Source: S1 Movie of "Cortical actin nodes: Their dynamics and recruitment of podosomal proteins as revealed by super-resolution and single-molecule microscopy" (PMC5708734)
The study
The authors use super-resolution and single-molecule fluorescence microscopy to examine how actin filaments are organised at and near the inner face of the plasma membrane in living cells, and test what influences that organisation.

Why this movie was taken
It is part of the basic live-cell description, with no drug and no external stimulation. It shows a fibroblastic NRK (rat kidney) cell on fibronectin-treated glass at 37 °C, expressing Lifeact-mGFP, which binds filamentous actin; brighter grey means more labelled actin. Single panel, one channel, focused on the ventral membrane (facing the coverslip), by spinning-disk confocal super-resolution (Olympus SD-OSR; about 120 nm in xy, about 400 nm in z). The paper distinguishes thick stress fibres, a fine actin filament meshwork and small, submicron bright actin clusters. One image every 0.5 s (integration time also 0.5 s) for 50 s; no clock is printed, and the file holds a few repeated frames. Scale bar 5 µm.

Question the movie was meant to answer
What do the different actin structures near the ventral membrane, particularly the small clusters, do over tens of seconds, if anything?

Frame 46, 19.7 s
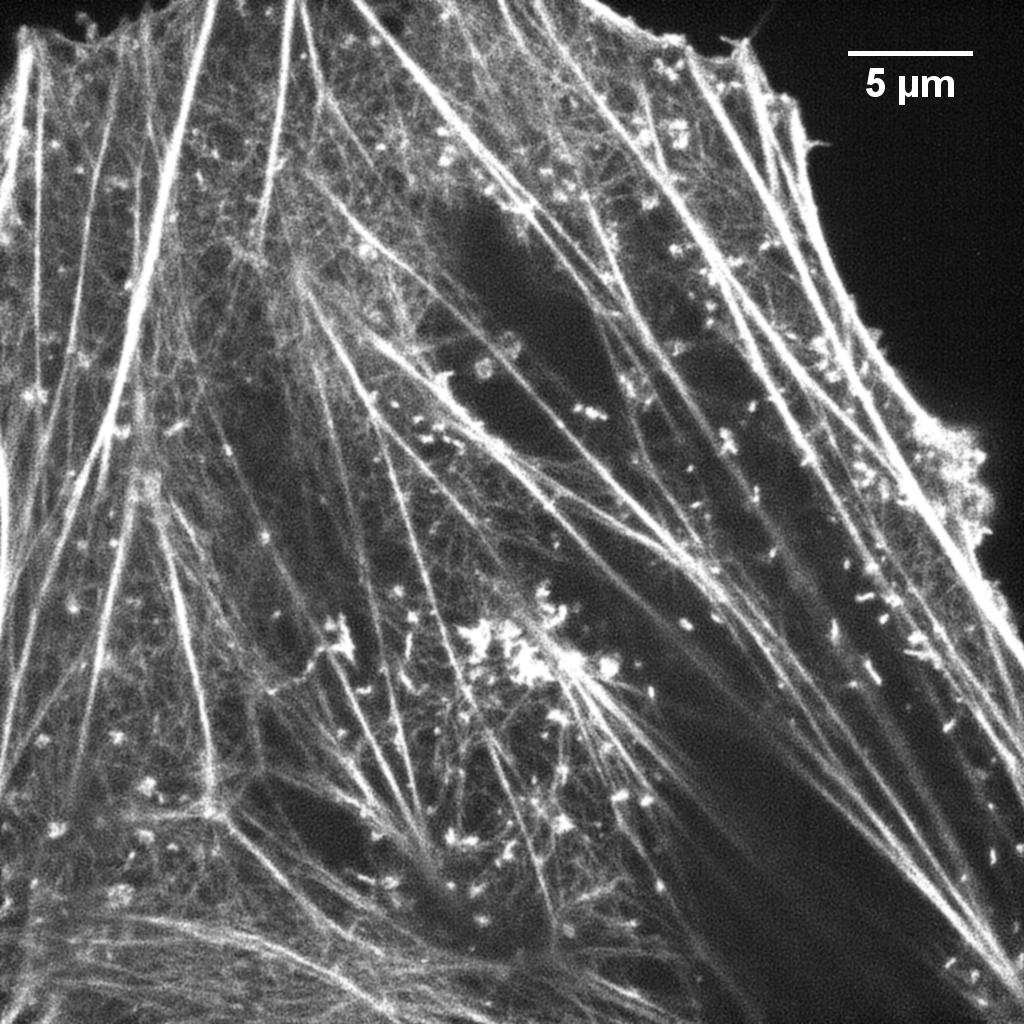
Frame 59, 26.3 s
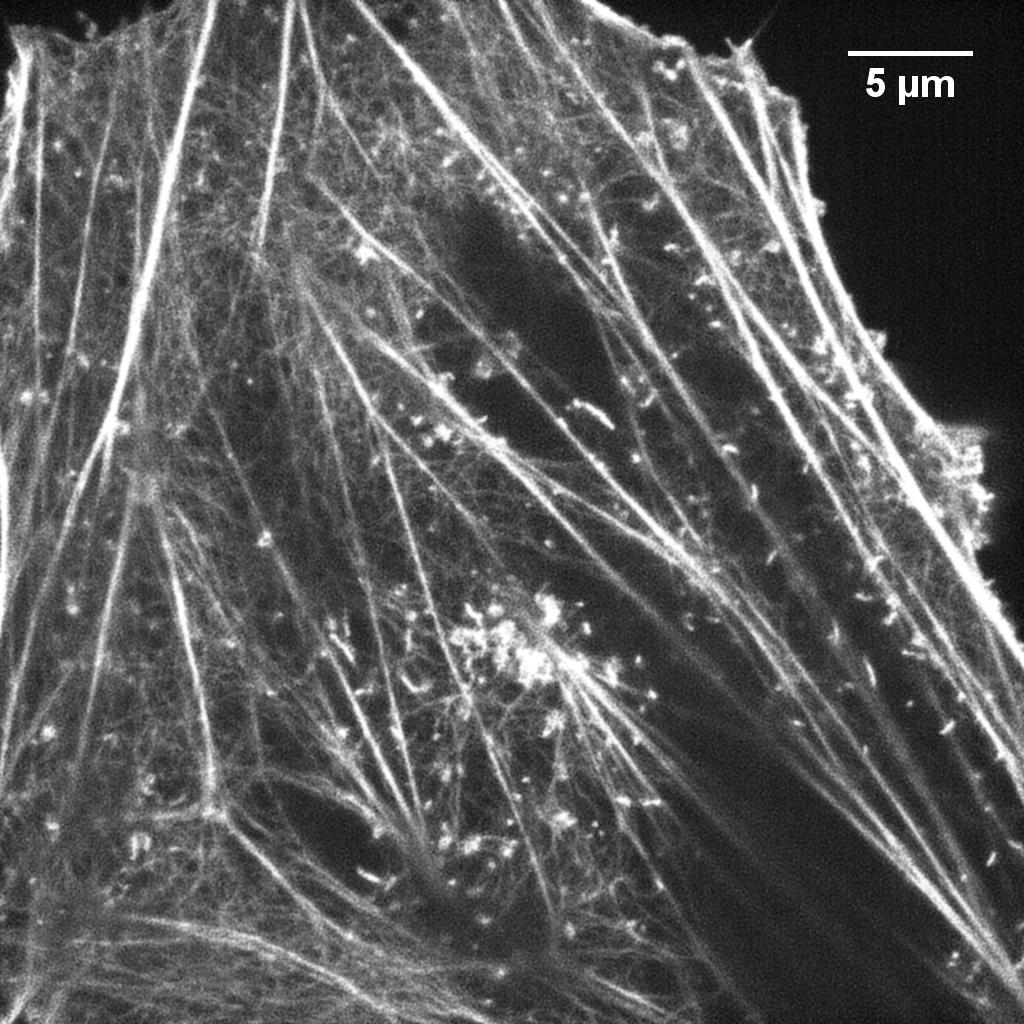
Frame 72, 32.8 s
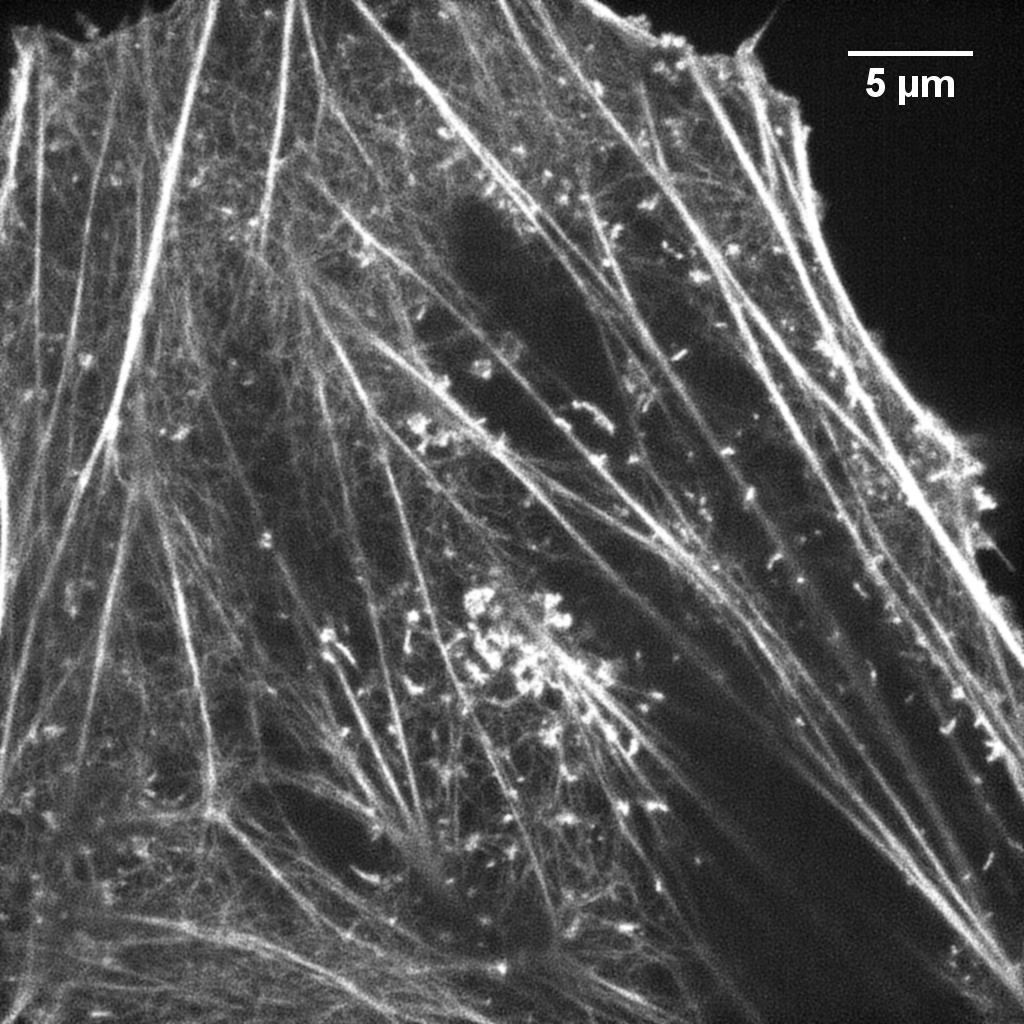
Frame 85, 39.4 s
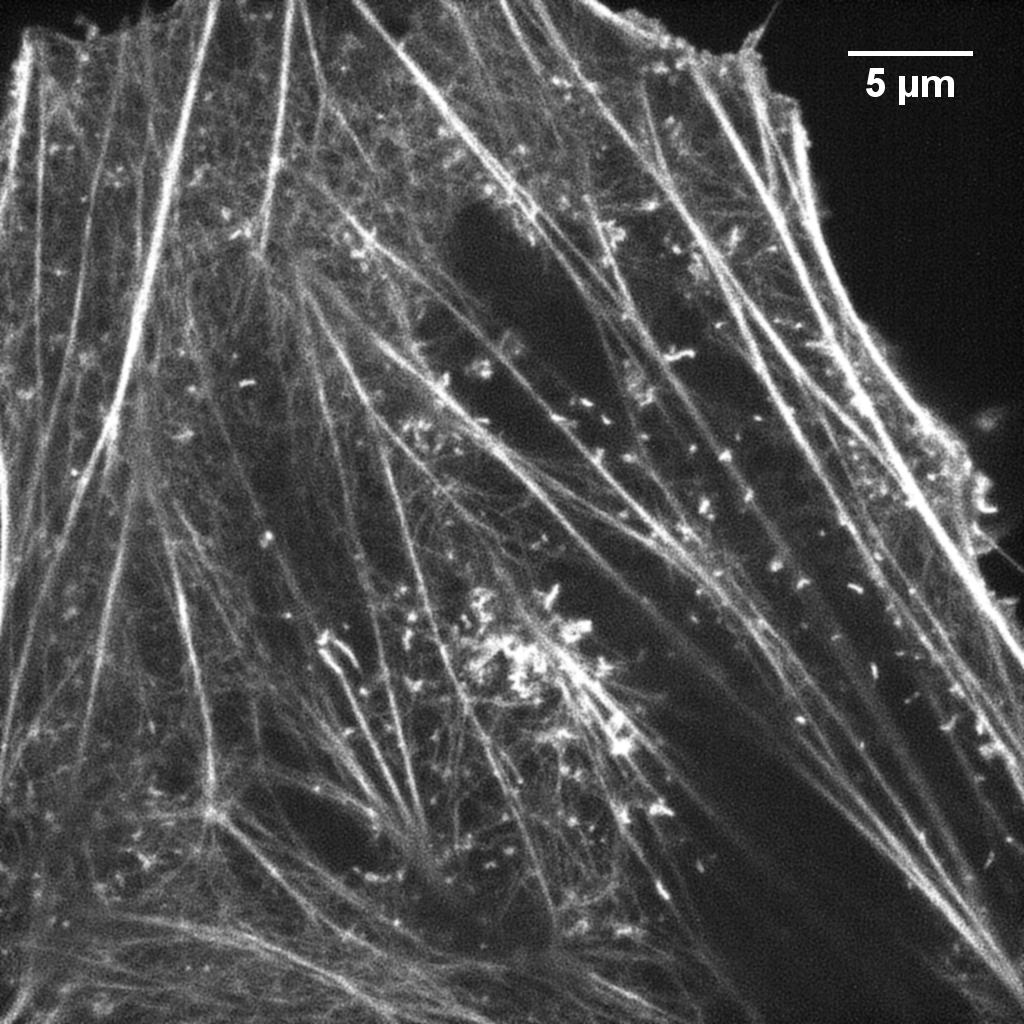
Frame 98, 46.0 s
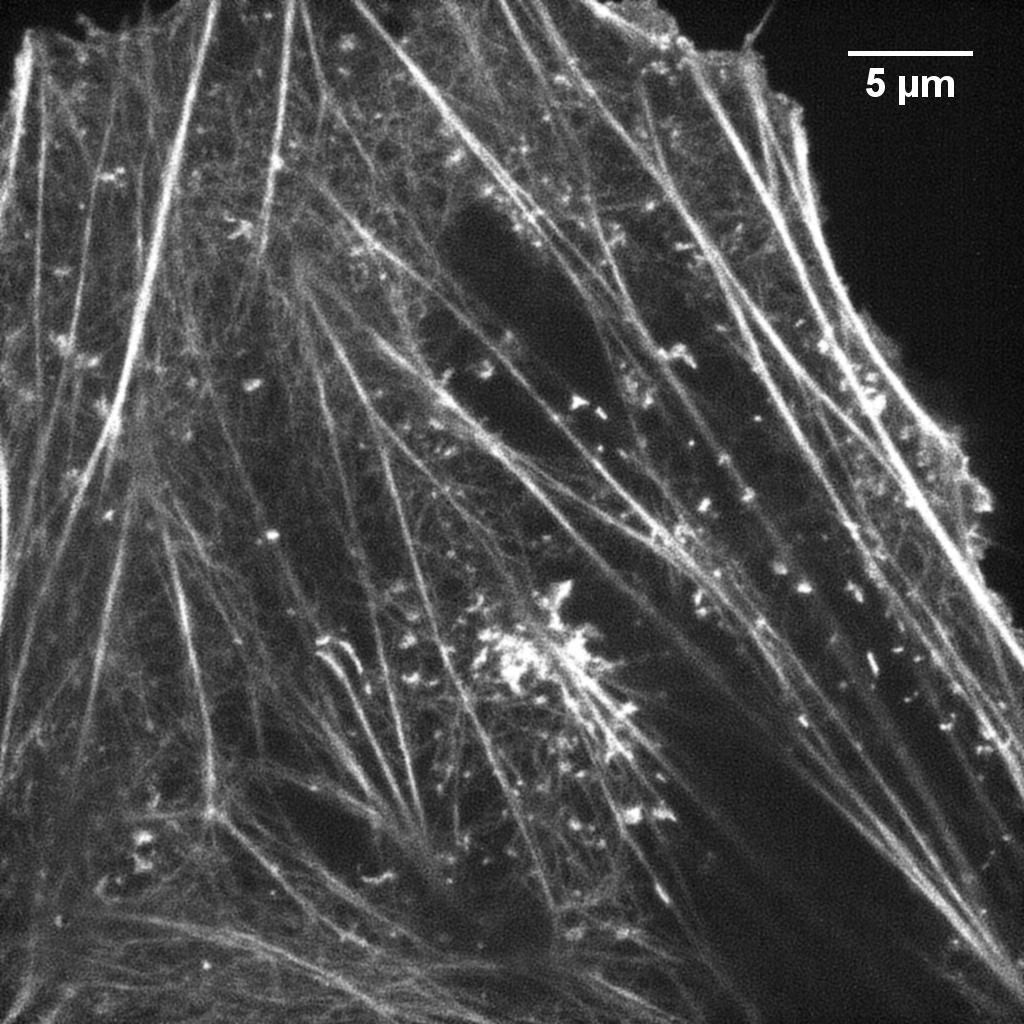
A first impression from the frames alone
One rod elongates, becomes beaded, breaks into dots and is succeeded by a new arch at the same place. Seen in frames: a short rod lengthens from about 17 s into a curved rod over 1 µm long, turns segmented by about 30 s and separates into dots by about 37 to 39 s. An angular clump then forms there and joins a neighbouring rod by about 49 s. The low background makes this unusually clear. Inference: beading before separation could mark severing at several points, actin on a membrane tubule undergoing fission, or several adjacent clusters transiently aligned. Re-formation nearby suggests a retained template or nucleator. A cluster lifecycle of elongate, bead, fragment and regather is not set out in the background.

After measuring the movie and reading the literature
Actin rod thins in middle, then regrows
In one spot under one living rat kidney cell, a small actin rod grew to a 2 µm arch, lost about half its labelled actin as its middle faded, and then its two remaining pieces grew or slid back and rejoined; this full cycle was seen once.

The full cycle was seen at one site in one cell; its cause is untested, and I could not validly count it elsewhere.

The first reader's sequence is real. In a dark gap between stress fibres a short actin rod begins to lengthen at about 13 s, takes in a small dot on its left, and becomes a smooth arch about 2 µm long by 26-30 s. Its outer tip advances at 0.060 µm/s. The middle then thins, a gap is open by about 38 s, and two main pieces remain. The inner piece thickens into an angular clump, the outer one moves back about half a micrometre, and they join by 50 s, the last frame.

Three corrections. A larger forked clump occupied this spot at 0 s and shrank first. The "new arch" is built from the remnants. Early beading is weak: contrast along the rod at 30-34 s is no higher than before, and only at 34.5-37 s is there a strong, stable pattern.

The useful measurement is the actin balance. Between 30 and 39 s bleach-corrected signal falls by about 53% and area from 0.87 to 0.36 µm2. The middle drops nearly to background while both ends stay. Clipping is at most 3% then. That argues against a simple cut that shares its actin between pieces. I infer uneven disassembly followed by regrowth. A lift of the middle out of the single plane remains possible: regional detail stayed sharp, but the neighbouring fibre profile widened, perhaps from a cluster on it.

Does it generalise? Only in part. Of 40 automatic splits in S1, 22 kept 0.75 or less of their signal and 7 kept 0.9 or more; in S2 the numbers are 6 and 1 of 10. Rods that do not split lose signal too, and the difference is weak in S1 and absent in S2. The detector includes some stress fibres and missed the target's rejoining, so I claim no rate. By eye, several other clusters faded into dots without regrowing. Return to used sites rests on four events.

The paper reports elongation, forks, splitting, merging and shrinkage, partly from this movie, and itself suggests polymerisation and depolymerisation. Fig 12 shows that clusters depend on Arp2/3 within 20 s. What is left is the signal loss during one split and the order split, regrow, rejoin. Clathrin plaques and lattice-edge actin show related behaviour. This is a clear single case of a known kind, of modest interest.

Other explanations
1. Severing at several points with actin conserved: about 5% as the main cause of this event. For: stable beads just before the gap; 7 of 40 other S1 splits kept at least 0.9 of signal. Against: this rod lost about half its signal and the gap cleared from within. Severing as a step within disassembly is untested.
2. Actin on a membrane tubule undergoing fission: about 5%; no marker. Rejoining and back-movement make it less natural; not excluded.
3. A hidden template (rim of a flat clathrin lattice or a basal compartment): about 20%, and it could coexist with the best reading. For: smooth arch, fitted radius about 1.7-2.3 µm over 54-72 degrees from 25.8 to 36.4 s. Against: the circle would be about 4 µm wide, no ring is seen, and the site becomes an angular clump.
4. Vertical movement through the slice: about 10-15%. For: a fibre beside it widened from 7.1 to 9.2 px at 32-39 s, although a side cluster lies on it then. Against: regional fine detail did not fall and both ends stayed while the middle went. Cannot be settled without z; this was the reader's own refuting test.
5. Separate clusters transiently aligned: partly true (one dot fused), but the central rod extended continuously.
6. Drift, splicing, bleaching, saturation: excluded as the cause.

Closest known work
Nearest: PMC5708734 (the source, opened): same structures, and every single step (elongate, split, shrink, merge) is reported, partly from this movie. Left as new: the signal loss during one split, mid-arc first, and the order split, regrow, rejoin at one site (n = 1).
PMC9576739 (opened, passages): Arp2/3 branched actin makes elongated strands along clathrin-lattice edges, partly or fully round them; similar shapes, mostly EM and after drug washout, smaller, clathrin identified.
PMC5511353 (opened, passages): clathrin plaques with N-WASP actin; kymographs of clathrin show quick, large fluctuations in shape and density and some break-up; not actin rods.
PMC3206032 (opened, passages): ventral F-actin waves, 1.61 µm/min, over 1 min and over 1.5 µm2; larger and slower than this tip (3.6 µm/min).
PMC5483015 (opened, passages): actin shells round basal compartments about 1.2 µm wide in epithelial cells; stationary, lost after an EMT-like switch, so a weak match.
PMC5316839 (opened, passages): actin vortices, stars and asters in HeLa; no such cycle in the passages read.
PMC5765046 (abstract only): podosome rosette fission, larger structures.

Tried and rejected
- Conserved severing as main cause of this event: rejected by signal loss.
- Regular oscillation: one full peak only; no period claimed.
- Site memory: loose test 161 of 965 versus 5% nearby, but it counts flicker about a threshold and small shifts. Strict test S1 2 of 13 versus 2 of 101, S2 2 of 18 versus 3 of 183: overlapping windows, 4 events; not established.
- Generality of lossy splitting: a check sets (S1 124, S2 24) were too permissive; a check missed the target and picked up fibres and meshwork; a check found the target among 40 S1 splits (median 0.75 left; 22 at or below 0.75; 7 at or above 0.9) but still includes stress fibres. Its value for the target, 0.18, is lower than the hand-measured 0.47, so it can overstate loss.
- Rejoining elsewhere: a check gave 4 of 15 (S1) and 1 of 10 (S2); a check gave 10 of 40 and 1 of 10, but several S1 hits are stress fibres or growing clumps and the target's own rejoining was missed. No count is claimed.
- By eye in a check, several bright S1 clusters (e.g. x 733 y 241; x 614 y 230; x 480 y 603) faded into dots with no regrowth in the time available; this counts against a general cycle. One (x 550 y 595) gapped while growing.
- Breakage at many beads by 30 s: contrast no greater than earlier.
- Ring around a vesicle: arch spans at most about 72 degrees.

